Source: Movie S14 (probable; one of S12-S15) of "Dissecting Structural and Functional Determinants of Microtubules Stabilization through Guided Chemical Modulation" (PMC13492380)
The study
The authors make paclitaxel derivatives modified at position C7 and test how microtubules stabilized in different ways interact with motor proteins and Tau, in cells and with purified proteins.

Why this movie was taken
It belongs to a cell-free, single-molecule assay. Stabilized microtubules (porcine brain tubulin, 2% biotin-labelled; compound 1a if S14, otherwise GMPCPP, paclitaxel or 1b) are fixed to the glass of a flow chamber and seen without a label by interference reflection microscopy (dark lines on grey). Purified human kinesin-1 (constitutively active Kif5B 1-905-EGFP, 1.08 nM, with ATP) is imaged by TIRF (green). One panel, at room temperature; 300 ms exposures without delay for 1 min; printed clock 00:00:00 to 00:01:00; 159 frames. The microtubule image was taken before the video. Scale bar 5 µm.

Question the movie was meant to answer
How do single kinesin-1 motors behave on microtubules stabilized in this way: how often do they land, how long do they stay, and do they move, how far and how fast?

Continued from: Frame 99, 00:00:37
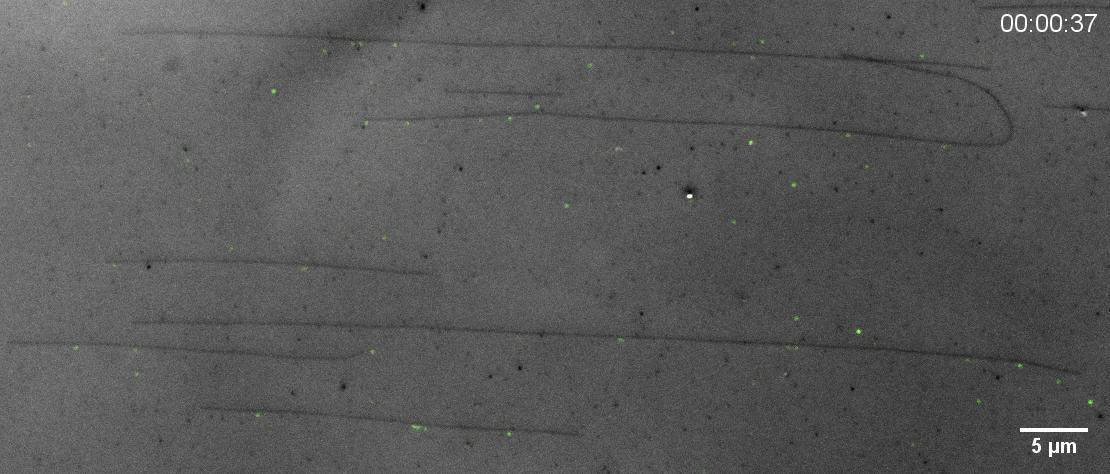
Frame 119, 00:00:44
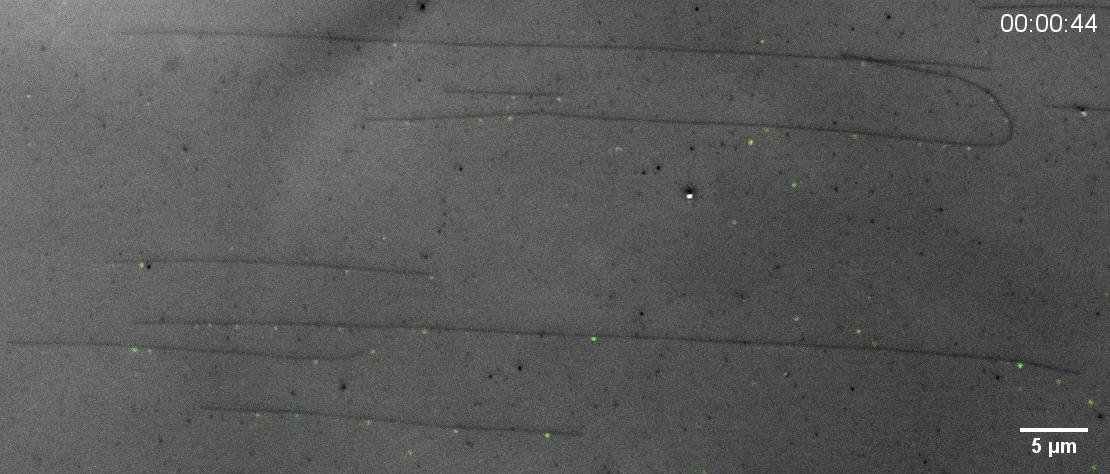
The queue on the lowest microtubule breaks up. Within about 1 s the clustered kinesins spread out; one continues tipward at about 0.6 µm/s, then stops for about 3 s, while the others are lost, by release or bleaching. Ahead, the bright motor that restarted covers about 3 µm at 0.7 µm/s, then stops again more than 2 µm short of the tip. Two motors stalling at separate sites, after normal walking, points to local obstacles or surface contacts.

On the longest lower track, the leader of the pair from the pile-up walks another 3 µm and reaches the stationary spot near the tip, where it merges and does not emerge. Its apparent run since the stall exceeds 11 µm, so it was never held back by the lattice in general. Farther back, a bright motor lands mid-lattice and walks about 2 µm at 0.5 µm/s; its brightness could mean several dimers. Faint new spots appear along the starting third, so landing sites remain available.

On the shorter filament above, two motors walk the opposite way at roughly 0.5 µm/s, one hesitating for about 1.5 s before resuming, and a newcomer appears at its likely minus end.

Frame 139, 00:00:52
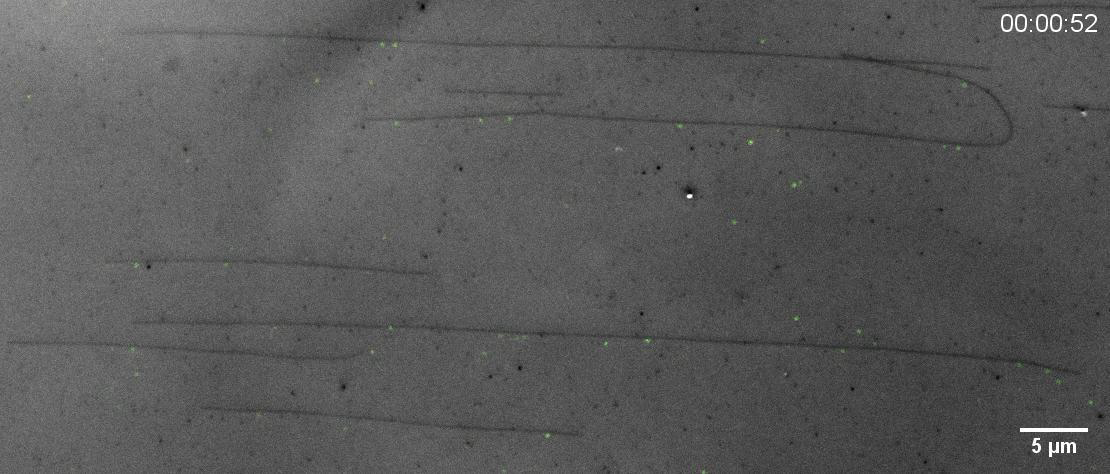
The bright signal on the longest lower microtubule resolves into two walking kinesins, which favours my earlier guess that it contained several dimers. Its brightness falls just as a second spot appears about 0.5 µm behind, and the two step in tandem at roughly 0.4–0.5 µm/s for about 4 s. The trailing one is then lost and the leader speeds up to about 0.65 µm/s, as if the partner had been holding it back. A still spot that appears just behind, slightly off the track, is probably a separate glass-bound arrival. The leader's run now exceeds 6 µm.

Near that microtubule's tip, a motor leaves the long-stationary spot where the earlier walker had merged about 6 s before, so a stalled walker, or its exchange partner, moves on. Behind, the row along the starting third clears within about 5 s, leaving one immobile spot.

On the lowest microtubule, the motor that had stopped for 3 s restarts and walks more than 3 µm before it is lost, whereas the one that stopped short of the tip has not restarted after 11 s. The newcomer at the shorter filament's likely minus end walks about 2.6 µm at 0.7 µm/s before it is lost, so that landing was productive.

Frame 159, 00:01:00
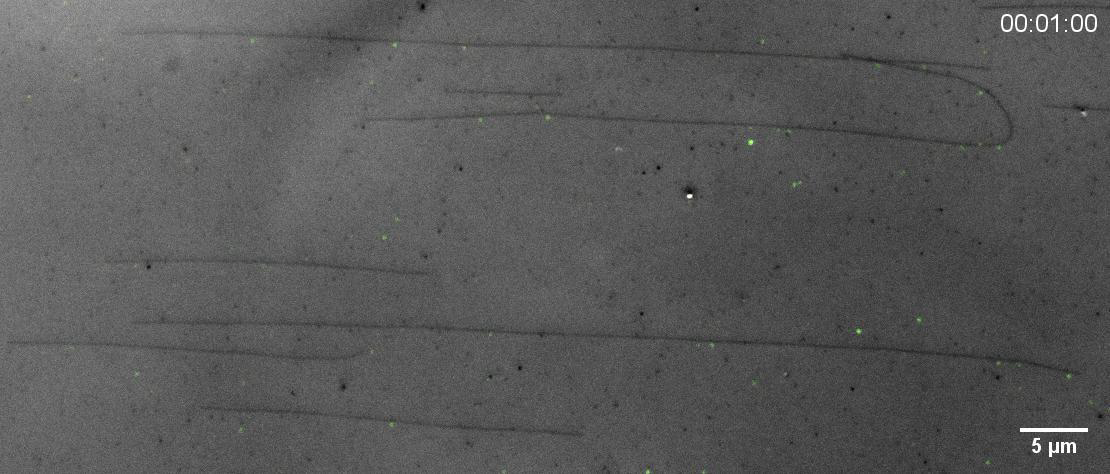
The long-stalled kinesin-1 on the lowest microtubule restarts after about 12 s, so this stop was not permanent inactivation. It creeps at first, then resumes about 0.65 µm/s, covers about 2.5 µm to the tip and is gone about a second later, probably by running out of track. Two other stalled motors are also under way: one on the hooked microtubule's lower limb reaches the free end after a stop of about 18 s, and one on the filament just below the longest track walks nearly 5 µm after about 20 s still. Temporary snags on obstacles or on glass fit such recoveries better than damaged motors.

On the longest lower track, the bright walker dims sharply within about a second, but a faint signal seems to go on at the same pace for almost 3 µm, so partial bleaching is likelier than release. Later a brighter motor appears near where it ends and covers about 0.9 µm in 1.1 s. The motor that left the tip site halts about 1 µm short of the tip. On the top filament, a walker leaves a stationary neighbour at roughly 0.7 µm/s.

Glass-bound signals still dim and brighten in place. Kinesin-1 therefore stays processive on these tracks through the minute, with intermittent local stalls; whether the stabilizer alters this needs comparison with the other lattices.

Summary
Kinesin-1 dimers bind stabilized microtubules, and known ATP-driven alternation of their heads carries them toward the plus end. At 0 s, motors sparsely occupied the lattice. From about 1 s, individuals walked steadily, usually at 0.55–0.7 µm/s, about 70–90 steps of 8 nm per second. Each filament set one direction; traffic ran oppositely on the top and longest lower filaments (3–5 s), and on close neighbours (12 s), so flow or drift cannot explain it. Runs ended in mid-lattice (by 9 s) or at tips (3 s and near the end), by release or sometimes bleaching, while newcomers landed. Traffic was interrupted locally: a walker passed a stationary motor at about 11 s, two motors met and stalled by 22 s and walked off together by 29 s, and a group gathered by 37 s and dispersed by 44 s. Several motors stalled for 10–30 s and then walked again. Movement continued to 60 s. Spots became fewer, most strongly those on glass, but new runs kept starting without a steady fall, so bleaching of adsorbed motors is a better explanation than depletion of free motor. The first interval probably skips about 2 s.

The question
The movie answers most of this for one lattice. Motors walk processively in one direction per filament, with a median speed near 0.65 µm/s (middle half 0.56–0.70) over about 170 tracked runs longer than 0.6 µm. Tracked runs have a median of about 1.7 µm and last about 2.7 s, with apparent runs beyond 11 µm (24–44 s). Some motors pause for 12–31 s before resuming. About 140 such runs began on roughly 225 µm of filament in a minute, or about 0.01 per µm per second at 1.08 nM; this is rough, because faint and short landings are missed and broken tracks count twice. Bleaching, blinking, glass-bound motors and track ends bias dwell and run length. Any effect of the uncertain stabilizer needs the same measurement on all four lattices.

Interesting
1. A walker may pass or be held up. Walkers crossed stationary motors with little delay (11 s and about 24 s); another joined a stalled motor, and the pair restarted together (20–26 s). Different protofilaments, or a neighbour on glass, could explain passing, and a shared protofilament blocking. In other work single kinesin-1 rarely avoids obstacles, whereas teams do (PMC6783262). Confidence is moderate because signals overlap. Two-colour kinesins at nanometre precision could test it.

2. Stalls are local and reversible. One motor on the lowest microtubule walked in, stopped for 31 s, 3 s and 12 s at three sites, walked between them and reached the tip (1–58 s); at least two others restarted after 13–20 s. Spontaneous kinesin pauses are put at about 0.1 s elsewhere (PMC6139881), so a snag on a lattice defect, obstacle or glass is likelier. Confidence is high for the restarts, low for the cause. Recurrence at fixed sites in longer kymographs, better-passivated glass and suspended microtubules would separate these.

3. Some of the longest runs carried more than one motor. Two bright walkers each resolved into a leader and a follower (about 36 s and 45 s), and one leader sped up after losing its follower. Several dimers travelling together may extend runs. Confidence is moderate for more than one dimer, low for the effect on run length, since brightness and run length were only weakly related overall. Counting bleaching steps and lowering motor concentration would test this.

